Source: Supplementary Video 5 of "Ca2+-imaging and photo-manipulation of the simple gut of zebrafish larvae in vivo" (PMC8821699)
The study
The authors film the gut of living, anaesthetised zebrafish larvae embedded in agarose. They image calcium in gut cells and use light to stimulate chosen cell types, to study how the gut moves.

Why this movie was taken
It tests the role of an individual nerve cell in the gut wall. The larva is Tg(hsp70: Gal4); Tg(UAS: ChR2-eYFP), heat-shocked at 6 days post-fertilisation so that scattered cells make ChR2-eYFP, a cation channel opened by blue light and tagged with a yellow fluorescent protein. It is filmed at 8 days. A small spot of blue light is aimed at a place in the midgut where a single ChR2-eYFP neuron was found. The movie is one greyscale view of the midgut through a 40x water lens; the fluorescence is not visible in the first and last frames. Each frame was a 1 s exposure; playback is 5 times real time. No clock, scale bar or light marker is visible in those two frames, and the exact times of illumination are not given.

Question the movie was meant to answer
Does the gut's movement change when this neuron is stimulated with light, and if so, where and how?

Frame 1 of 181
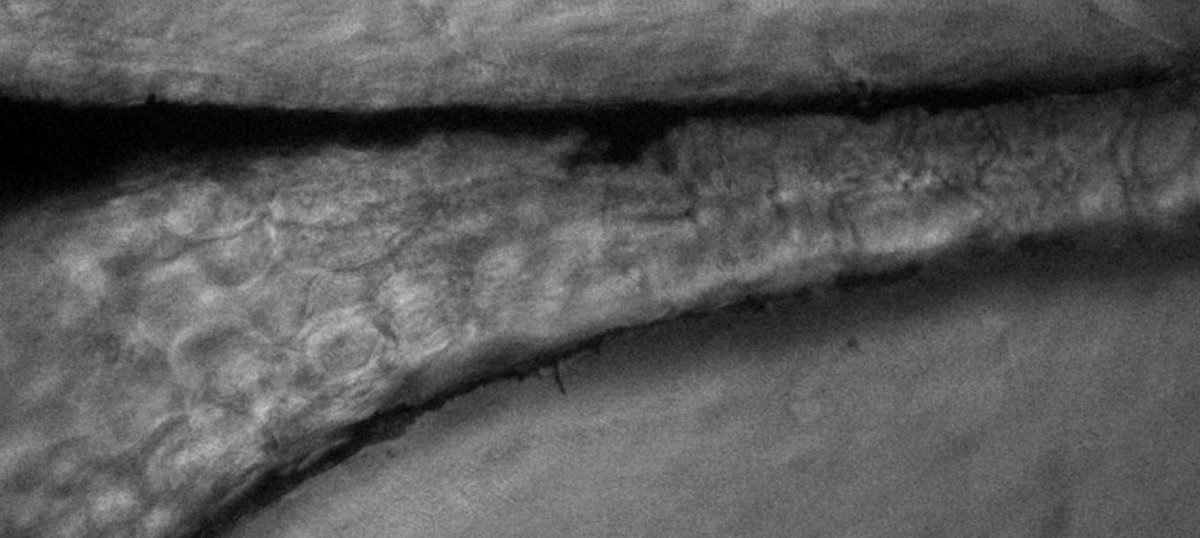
The midgut of this 8-day larva is a simple tube: an epithelium around a lumen, wrapped by inner circular and outer longitudinal smooth muscle, with enteric neurons scattered along the muscle. In 7-day zebrafish larvae, waves churn the wide intestinal bulb from anal to oral, while propulsive waves run anally from the bulb-intestine junction. Larvae without enteric neurons lose the regular cycling and much of the propulsion [PMC5130169], so neurons do more than trim a muscle or pacemaker-cell rhythm. Excitatory neurons promote contraction and inhibitory ones relax the muscle. Here, blue light should open ChR2 in one neuron, let cations in and depolarise it. Its transmitter type is not given, so the gut could contract, relax or change its wave pattern, near the cell or further along its projections.

In this unlabelled view, the gut tapers from a wide region, probably the oral side, to a narrow tube, with dark, probably melanophore-pigmented tissue along its borders. Rounded outlines in the wide part are probably epithelial folds or luminal contents; fine transverse creases in the narrow part suggest a folded mucosa. No sharp ring-like constriction pinches the tube now, but a single frame cannot tell rest from a slow wave. Neither the neuron nor the light is visible, so this is a starting posture, not a proven unstimulated baseline.

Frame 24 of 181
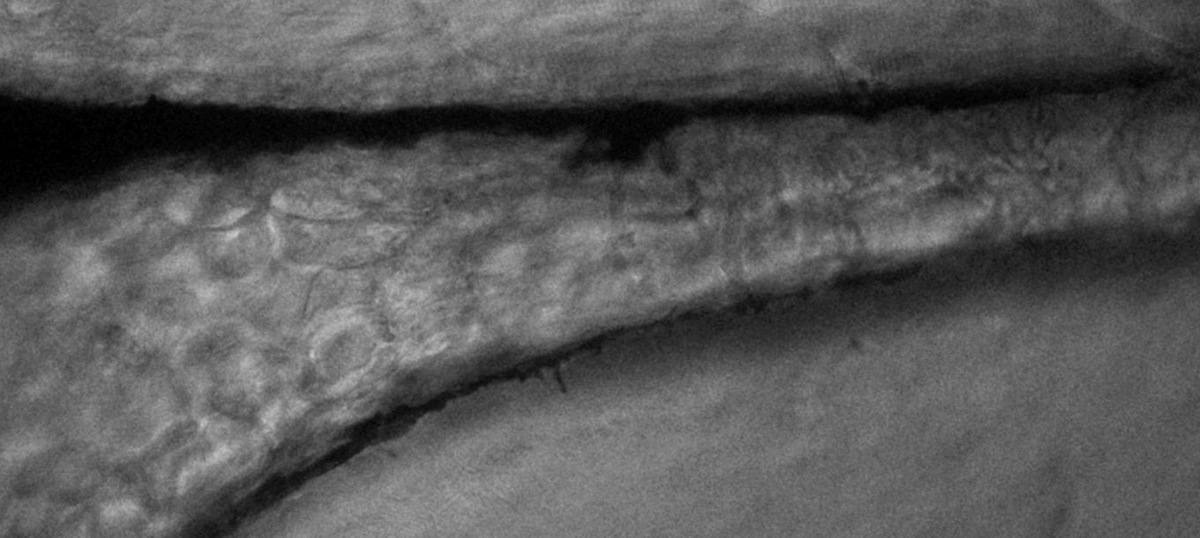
The wide midgut squeezes and recovers twice, around frames 5 and 17, so a rhythm of about 12 s (at one exposure per frame) is running before any light is seen. Each time, a large rounded profile near the ventral-looking wall flattens into oblique folds and is round again within about three frames, as smooth muscle probably contracts weakly and relaxes. Its return to the same shape and place marks it as a wall fold rather than freely carried contents.

Each squeeze begins near the taper and spreads toward the wide end within one to two frames. In zebrafish larvae generally, the intestinal bulb shows such anal-to-oral churning waves [PMC5130169], which supports reading the wide side as oral.

Farther along, the narrow tube smooths its creases and its ventral-looking edge moves outward around frame 9, then creases return and the edge moves back, probably as local muscle relaxes and regains tone. Adjacent body tissue and the pigmented borders stay almost still, and the taper itself hardly shifts. No ring closes the tube. This spontaneous motility, with a quiet taper, is the background against which the neuron's effect must be judged.

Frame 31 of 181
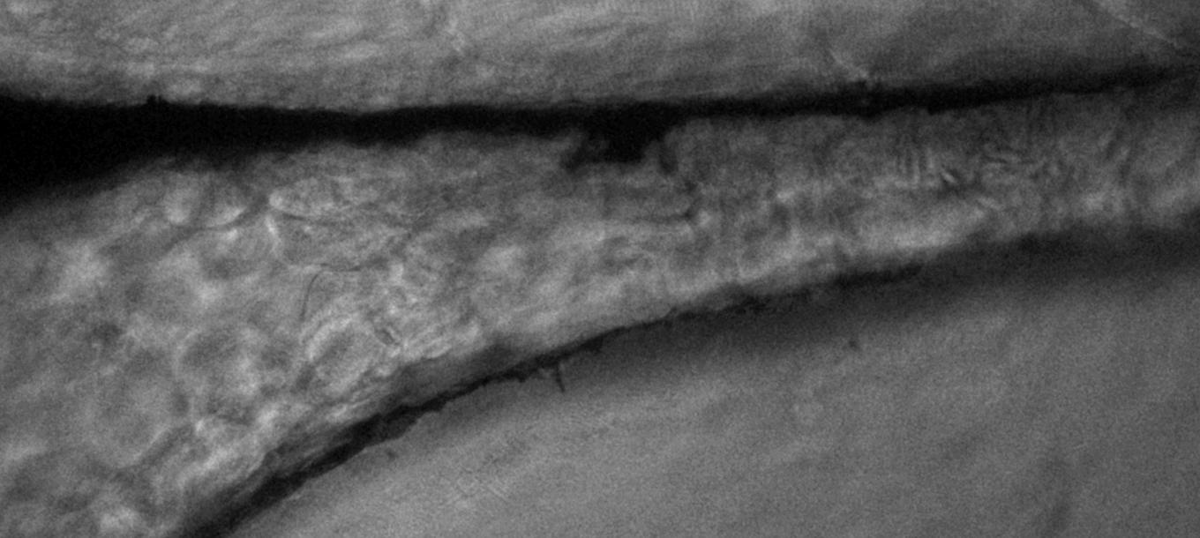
The wide part of the midgut makes a brief, local movement while the tube stays open. The rounded profile near the ventral-looking wall holds its shape at first, then within about two frames stretches into an oval lying roughly along that wall, and a crease beside it lengthens. By the end it is only partly rounded again. A quick deformation followed by slower recovery fits a weak smooth-muscle contraction squeezing or shearing the mucosa, then relaxing, although a fold tilting through the focal plane could look similar.

The narrow part moves on its own schedule: transverse creases become clear at its far end before the wide part deforms, and fine folds then sharpen nearer the wide part. That order hints at activity spreading toward the wide region, but the creases come and go too irregularly to establish a travelling wave.

The pigmented borders barely move, so neither constriction nor dilation is strong. This resembles the earlier activity, and without the light timing it cannot be credited to the ChR2 neuron.

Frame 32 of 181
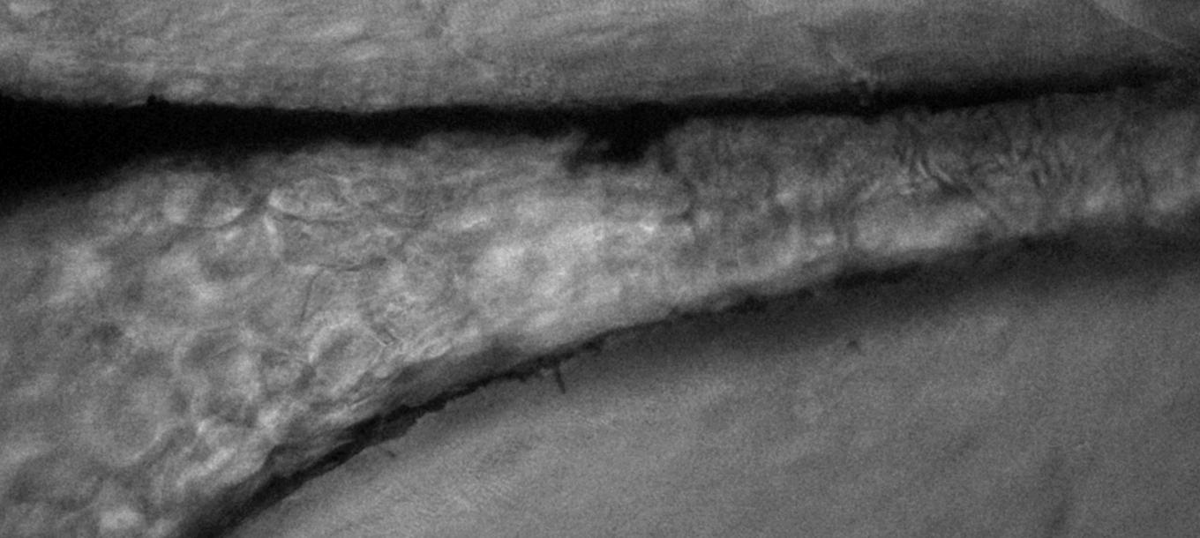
The blue-light stimulus may have begun here, though the frame alone cannot prove it. The gut wall where the wide part tapers into the narrow tube brightens within one exposure as a diffuse patch, while the pigmented border beside it stays in place. Scattered stimulation light, perhaps with some eYFP emission, could produce this glow; no cell body or neurite is resolved, so it does not pinpoint the neuron. Wall tissue shifting through focus could also change transmitted brightness.

If this is the light, ChR2 should be opening and depolarising the neuron, but the muscle shows no clear reply yet: the tube neither constricts nor dilates at the patch. In the narrow part, mucosal creases sharpen and become more oblique, while the rounded profile in the wide part keeps regaining its shape. Both continue motion already under way, so they are probably ongoing muscle activity rather than an evoked response.

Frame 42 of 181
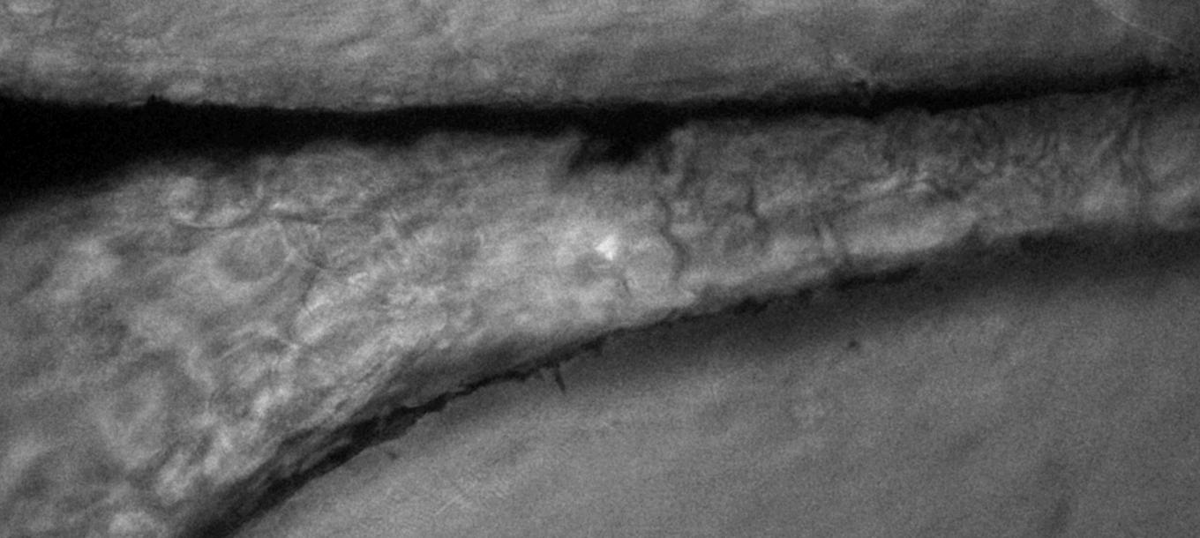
The blue light is now probably exciting the ChR2-eYFP neuron, and the gut wall on its wide, probably oral, side is contracting. A compact bright body emerges from the earlier diffuse glow at the taper within about two frames and persists, as an eYFP-filled cell body would, though a refractile granule coming into focus is possible.

The wall carrying this body slides toward the wide region almost at once and keeps going, by about a quarter of the local gut width, while the pigmented borders stay fixed. The wall farther into the wide region barely shifts on balance, so the stretch between it and the cell shortens by about a fifth. The ventral-looking wall there also begins to draw inward, leaving a dark gap beside the body wall, so circular as well as longitudinal muscle is probably active. On the cell's other side a crease deepens and the wall lengthens slightly, as if stretched passively.

In the wide part, the rounded profile holds at first, then flattens around frame 41, on time for the ongoing rhythm. No comparable slide occurred before the glow, so excitation of nearby muscle by the neuron, directly or through other neurons, is the better reading; a coincidental spontaneous contraction is still possible.

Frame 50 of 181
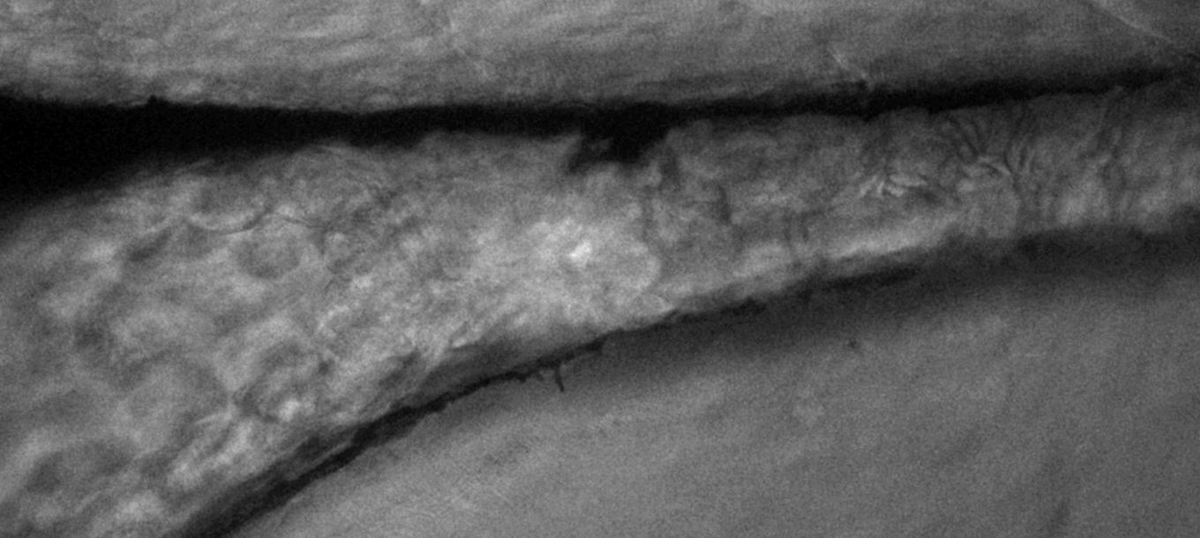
The wall on the oral side of the neuron keeps contracting under the light. The bright, presumed ChR2-eYFP cell body keeps sliding slowly toward the wide region, with the crease on its narrow side following. A darker rounded profile in the wide part moves slightly the opposite way early on, and the stretch between the wide part and the cell is now about 30% shorter than before the light, while the stretch on the narrow side is about 10% longer. Shortening on one side and stretch on the other place the active muscle orally of the neuron.

The ventral-looking wall in the same stretch stays drawn in, by roughly a twentieth or more of the gut width, so circular muscle probably contracts along with longitudinal muscle. This is a partial narrowing; no ring closes.

The wide part briefly holds oblique folds along the ventral-looking wall, then its large rounded profile returns within about two frames and rests while the taper keeps sliding. The fast squeeze and the slow drag are therefore probably separate contractions.

Far along the narrow tube, folds bunch into a fan by the end, probably as local muscle shortens. Sustained contraction near the presumed neuron fits an evoked response, though one trial is not proof.

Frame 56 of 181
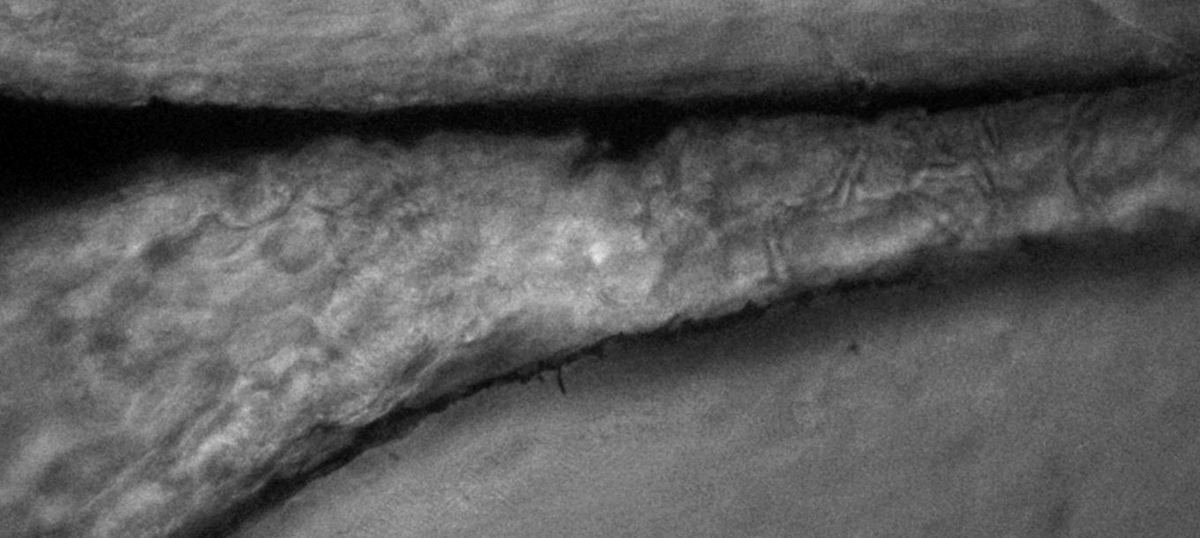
The oral-side contraction reaches its peak, and then the contracted stretch begins to be carried toward the narrow tube. The presumed ChR2-eYFP cell body slides to its farthest point, about half the local gut width from its start, by frame 53. It blurs for two frames, probably slipping out of focus, then reappears and moves back. The wall between it and the wide part remains about a third shorter than before the light, and the ventral-looking wall there is drawn in most clearly now, beside a widened dark gap. The contraction has therefore not let go, even though the cell's position reverses. No ring closes the lumen.

Creases on the cell's narrow side have crept toward it, so that stretch now shortens too, and the earlier passive lengthening is lost.

The wide part stays nearly still at first, then shears abruptly over the last two or three frames, about a dozen frames after its last squeeze. Its large rounded profile loses its outline, folds line up obliquely along the ventral-looking wall, and the tissue is pushed toward the taper. This recurring squeeze, probably paced in muscle or ICC-like cells and shaped by enteric neurons, helps explain why the taper starts back.

Farther along, the bunched fan opens into separate creases, suggesting local relaxation.

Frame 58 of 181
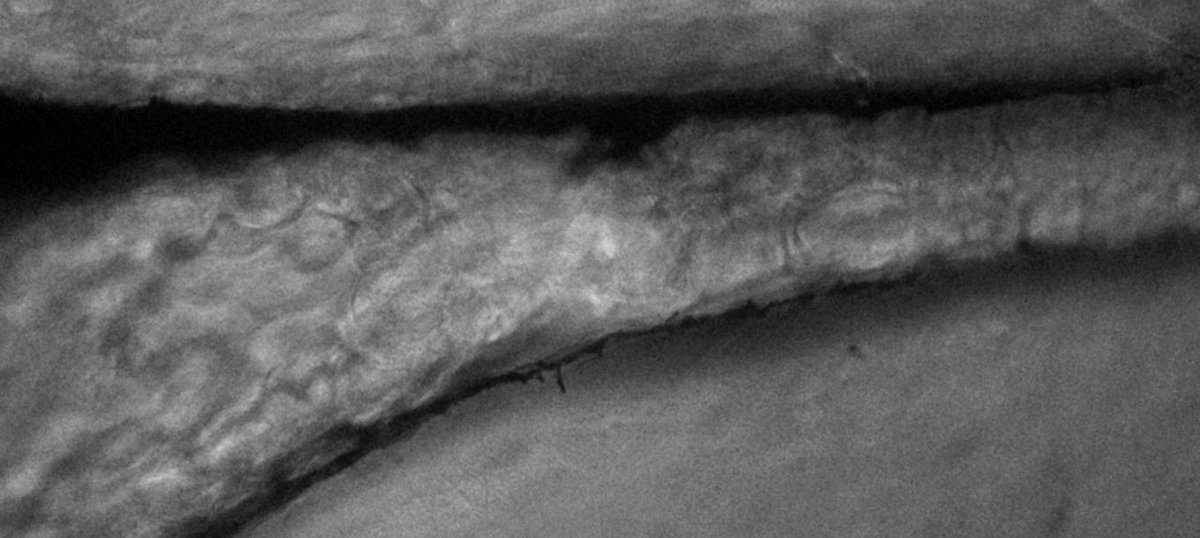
The midgut keeps moving toward the narrow tube, while the wide part recovers from its abrupt squeeze. Its large rounded profile is back within one frame and then drifts with its neighbours toward the taper, so shape recovers faster than position. Circular muscle there is probably relaxing while tissue is still carried anally, although a fold returning to focus could also restore the outline.

The presumed ChR2-eYFP cell body shifts the same way by a smaller amount and blurs, and the crease on its narrow side moves with it. Because the wide-side wall moves at least as far as the cell, the stretch between them stays short, and its ventral-looking wall remains drawn in. The drag on position is being undone, but the oral-side contraction is not: a contracted piece of gut is being displaced as a unit.

In the narrow tube, the oblique creases first crowd farther along, then give way to an oval mucosal profile and a few straighter creases. Local muscle is probably relaxing there and rearranging folds; no ring forms. The anal shift could be the ongoing motility of the whole gut rather than a change in the neuron's output.

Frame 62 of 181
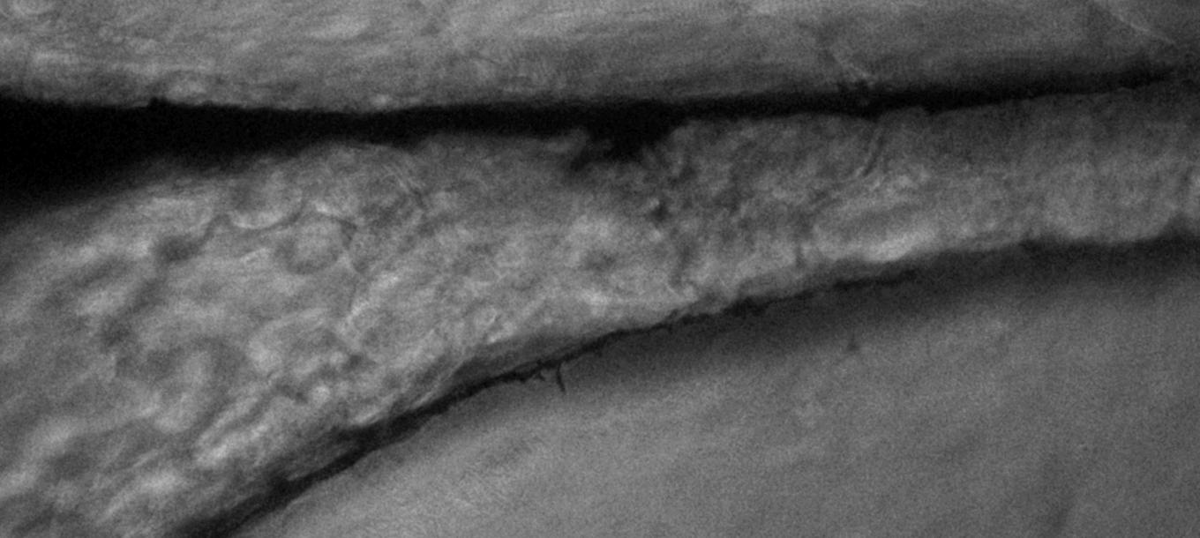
The blue light probably switches off at the end of this interval. The diffuse glow at the taper and the presumed ChR2-eYFP cell body hold through three frames, then both disappear in one exposure, while nearby wall landmarks remain. A focal shift alone would be unlikely to remove both so cleanly. Since the glow first appeared at frame 32, this suggests about 30 s of illumination, if each frame is one exposure, and strengthens the stimulus reading. Without light, ChR2 should close within a fraction of a second and let the neuron repolarise, though effects on muscle could last longer.

The gut reverses just before the light goes. The wide part and the taper together move toward the narrow tube until about frame 60, then move back toward the wide region at frame 61, with the glow still on, and continue so at 62. The turn therefore cannot be a response to switch-off. Through it the oral-side stretch stays about a third short, so the contraction lasts to the end of the light.

The narrow tube loses its far creases and its far ventral-looking edge stands farther out, probably as local circular muscle relaxes or contents fill it. A similar widening appeared around frame 9, before any light, so it is probably part of the ongoing cycle.

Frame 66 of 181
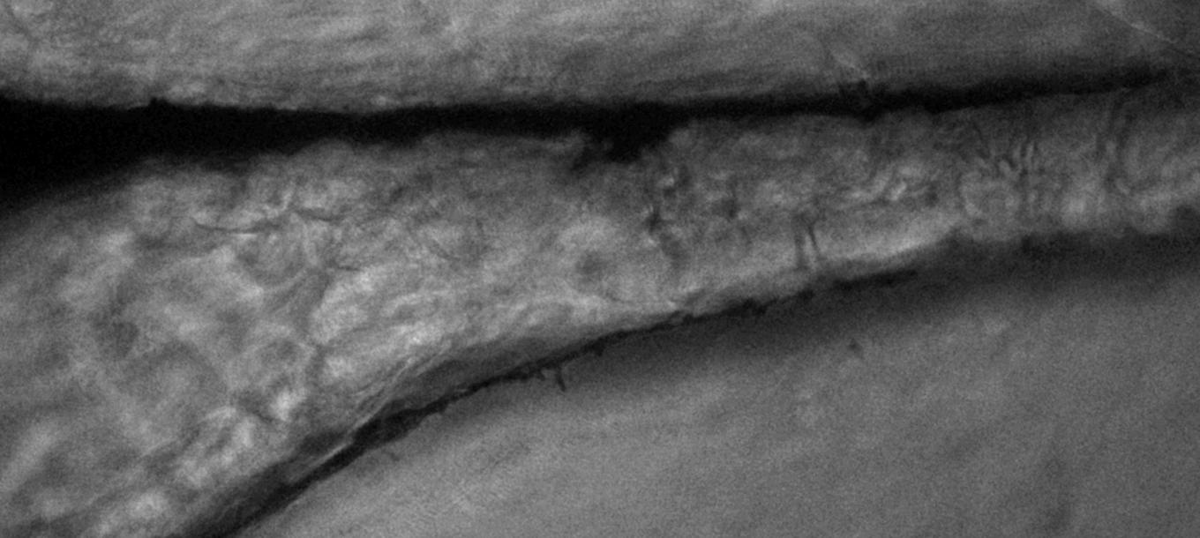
With the light probably off, the stretch on the oral side of the neuron starts to lengthen, slightly at first, which fits muscle slowly relaxing once the neuron is no longer driven. The wide part's ventral-side folds creep away from the taper while the taper hardly moves, so the wall between them is drawn out.

The midgut's other activity does not depend on continued excitation of the neuron. Far along the narrow tube, the outer edge moves back in and transverse creases return over the first few frames, then crowd into a fan beside an oval fold, probably as local muscle regains tone and bunches the mucosa.

The wide part then squeezes again at about frame 66, roughly 12 frames after the last time. Its folds shift faster over the last two frames, the rounded profiles lose their clear outlines, and oblique lines sharpen along the ventral-looking wall. This squeeze also adds to the pull on the oral-side stretch, so relaxation and spontaneous activity cannot be separated yet.

The timing favours a recurring rhythm over a new response to switch-off. A lingering effect of stimulation remains likely, because the stretch is still far shorter than before the light. No ring closes, and the glow does not return.

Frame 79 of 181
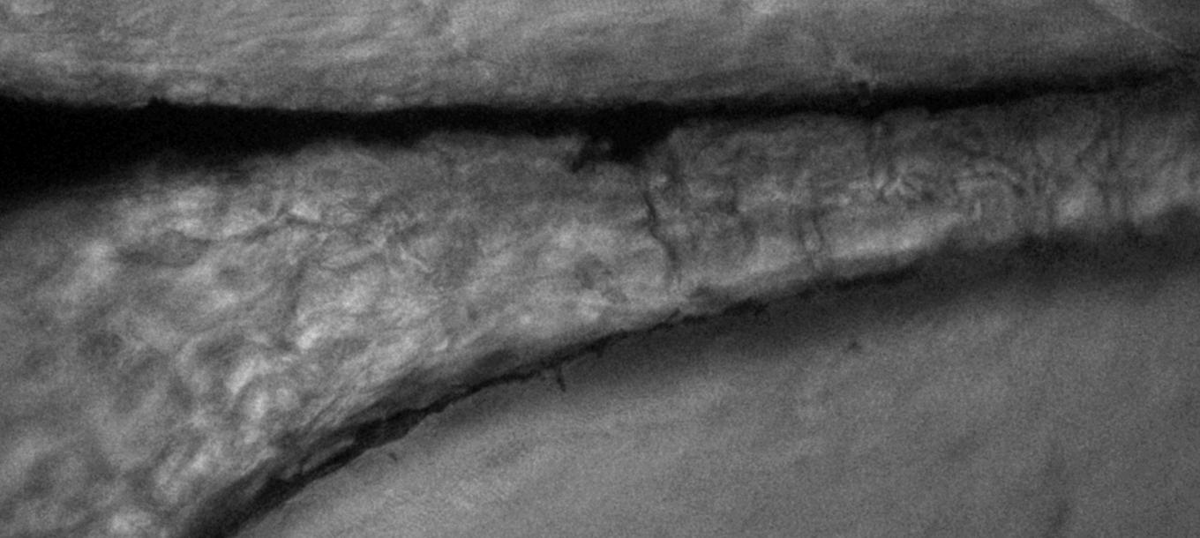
The stretch on the oral side of the neuron relaxes during these frames, while the wide midgut completes one squeeze and starts another. The wide-side wall slides away from the taper, which hardly moves, so the shortened stretch lengthens by roughly a tenth to a fifth but does not regain its length before the light. A slow, partial relaxation after switch-off fits muscle released from the neuron's drive.

In the wide part, folds shear into oblique lines along the ventral-looking wall at first, begin rounding within about two frames, and then hold almost still with the large rounded profile restored. Around frame 78 they distort again. Smooth muscle is probably contracting briefly, relaxing, and waiting for the next cycle. Both squeezes appear first near the taper and spread toward the wide end within about a frame, in the anal-to-oral direction if the wide part is oral.

Similar squeezes have come roughly every 12 frames since before the glow, or about 12 s if each frame is one exposure. That near-constant spacing before, during and after the glow weakens the idea that the neuron drove them and favours a pacemaker elsewhere in the gut.

In the narrow tube, the fan loosens, the far creases fade, and straight transverse creases return with the new squeeze.

